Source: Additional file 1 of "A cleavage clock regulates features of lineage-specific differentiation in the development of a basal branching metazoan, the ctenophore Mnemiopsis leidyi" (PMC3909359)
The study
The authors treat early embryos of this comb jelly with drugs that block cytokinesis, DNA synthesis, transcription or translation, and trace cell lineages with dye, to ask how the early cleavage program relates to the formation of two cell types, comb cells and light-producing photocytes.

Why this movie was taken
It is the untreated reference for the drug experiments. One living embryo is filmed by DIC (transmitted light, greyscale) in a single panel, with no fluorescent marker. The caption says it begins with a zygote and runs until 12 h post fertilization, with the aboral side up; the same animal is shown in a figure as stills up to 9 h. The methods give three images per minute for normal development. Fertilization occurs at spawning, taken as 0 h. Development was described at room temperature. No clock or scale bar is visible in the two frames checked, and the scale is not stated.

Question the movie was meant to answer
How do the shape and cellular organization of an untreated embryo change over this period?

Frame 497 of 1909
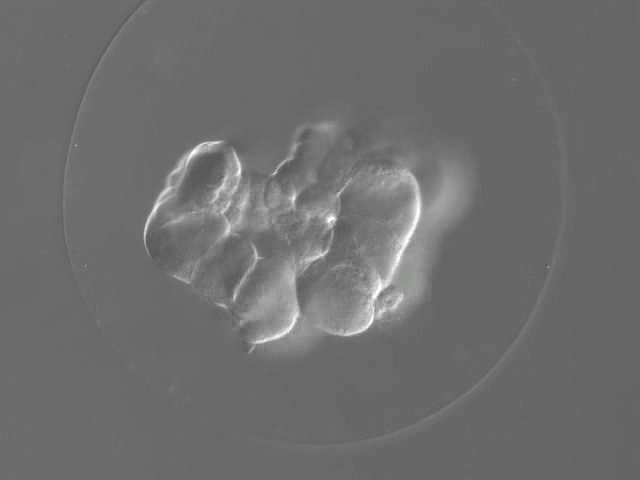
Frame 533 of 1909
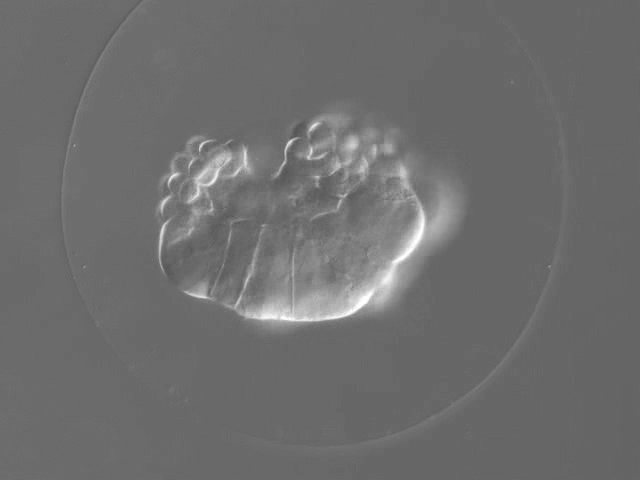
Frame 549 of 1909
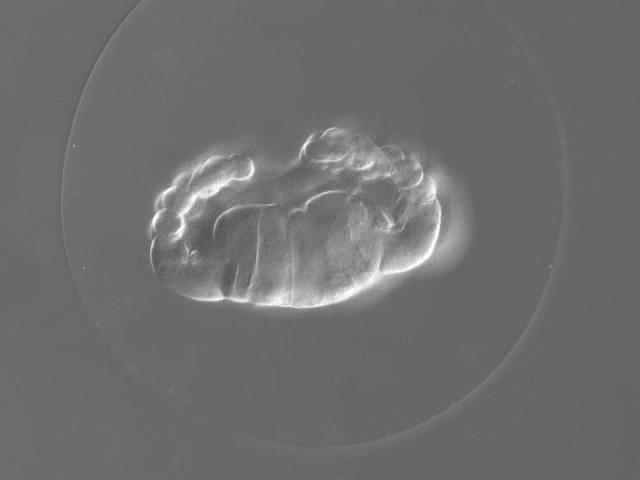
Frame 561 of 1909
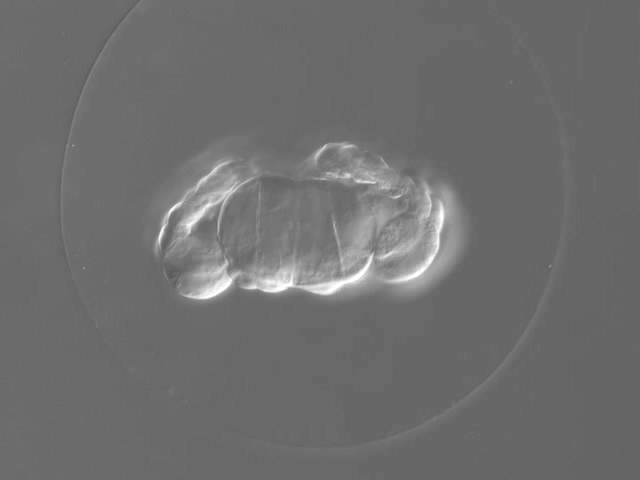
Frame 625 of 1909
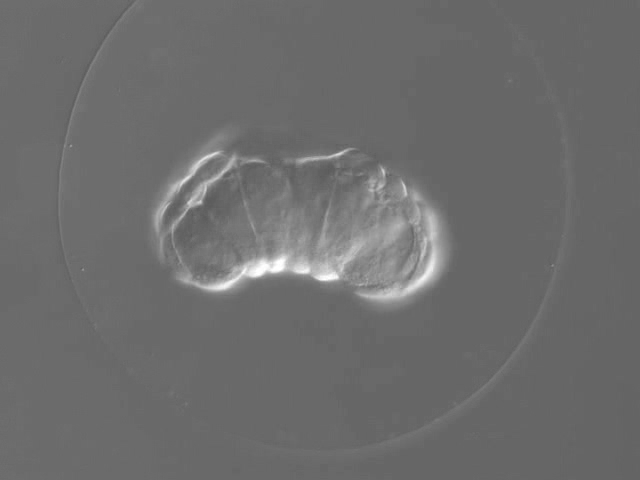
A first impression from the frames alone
A row of small oral knobs forms, then disappears from the outline as gastrulation starts. Seen: the oral margin is scalloped at 561. By 600-625 it carries about four small, similar, crowded round knobs. At 600 one macromere column seems to end in about two knobs. The knobs merge into one bright rim by 655, and the margin is smooth and concave by 709. Established: in other ctenophore work, macromeres bud oral micromeres at gastrulation, and these give mesoderm. Inference: more knobs than columns fits buds that are then taken inside better than constricted macromere ends. The summary leaves this event out, although it could be the start of mesoderm internalisation. No wall clearly cuts off a knob, so constriction remains possible.

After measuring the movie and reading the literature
Big yolky cells narrow at the mouth side
In one comb jelly embryo, the large yolky cells narrow at the future mouth side and show a row of four small bulges there just as the embryo begins to fold inward.

What could not be tested comes first: there are no nuclei, membranes, z-stack or second embryo, so whether a knob is a cell cannot be settled. Everything here is one embryo in one optical section.

At the start of gastrulation the embryo's core is a block of tall yolky macromeres under a spreading cap of micromeres. The row of knobs reported on the oral face is real. Scallops appear at 557-561, and four knobs are present in 8 of 8 frames read at 593-621. Three are alike; the fourth is about twice as wide. The paper's Figure 2J shows them too, without comment.

As the knobs form, the macromere block changes shape. The distance between its left and right walls falls from 88 to 45-49 px orally and rises from 69 to over 90 px aborally, in about 12-15 minutes at three images per minute. Focus is steady through this interval. I therefore favour narrowed column ends over budded cells, at about 65%. The first reader's argument that knobs outnumber columns is weak: the middle wall meets the gap between knobs 2 and 3 in 8 of 8 frames. But the evidence is not clean. The left wall stops short of its gap in 6 of 8 frames and the right wall lies off its gap by more than 6 px in 7 of 8. One-to-one matching is measured for one of three walls; for the rest it is a visual judgement. Separate micromeres remain possible at about 25%. What drives the narrowing, contraction or squeezing, is untested.

The knobs' disappearance is partly confounded. They blur at 625-645 while walls are lost, but the operator refocused between 645 and 649, so the later smooth rim is another plane. Small compartments under the rim after 657 could be oral micromeres, or simply cells newly in focus; I rate these about evenly.

Oral micromeres themselves are known. The paper says macromeres generate them, and PMC3283466 describes mesodermal micromeres born at the oral pole that enter the blastocoel. What may be left as new is the oral narrowing beforehand, an example of a widespread kind of cell shape change. I found no open description in this animal, but the older lineage paper was not available to me.

No other opened movie covers the stage. Membrane and nuclear labels in 3D at 3-4 hpf, with myosin staining, would decide whether narrowing precedes division and whether the narrowed end becomes the micromere.

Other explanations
1. Knobs are already separate oral micromeres at 593-621 (first reader). For: round discrete outlines; two of three walls fade above the knobs and end over a knob, not at a gap; the paper says macromeres make oral micromeres. Against: middle wall continues to a gap in 8 of 8 frames; gradual origin from broad scallops; no closing wall seen. About 25%.

2. Passive squeezing of the column ends by flanking cells or the micromere sheet. For: flanking cells bulge orally as the centre becomes concave. It is a rival cause, not a rival identity, and is not separable from active constriction here; about even.

3. Focus or display artefact. Formation: under 5%, since envelope sharpness is flat from 561 to 645 and knobs form over many frames. Disappearance: largely confounded by the refocus.

4. Small compartments after 657 are other cells brought in by the new plane: about 50%.

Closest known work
Nearest opened: PMC3283466 (passage), which describes 'mesodermal micromeres born at the oral pole (site of gastrulation) that enter the blastocoel' in Mnemiopsis. Same: oral micromere birth, my uncertain second step. Left as new: only the oral narrowing and knobs beforehand.
PMC3909359 (source, opened): same embryo; oral micromeres stated, knobs pictured in 2J without comment.
PMC7441587 (opened, passages): Par-6 during gastrulation; no macromere narrowing found.
PMC13391361 (opened, passages): blastoporal organizer and Brachyury in later stomodeal invagination.
PMC12412431 (opened, passages): nuclear beta-catenin at the oral pole.
PMC3169577, PMC2988786 (opened, passages): expression only.
PMC13245172, PMC4021642 (opened, no match to terms).
Apical constriction papers such as PMC5338918 were seen as abstracts only. The lineage paper cited as reference 4 was not read and may describe this.

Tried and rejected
Outline lobe counts varied from 2 to 5 per frame, so gaps were remeasured as brightness minima along the rim. The rim threshold in a check misses the gap at 272. My first claim, one knob per column for all four, rested on visual tracing; the path test supports only the middle wall, so it was narrowed. Wall tracking beyond 645 was not attempted because of the refocus. Searches for ctenophore gastrulation cell shape found nothing closer.

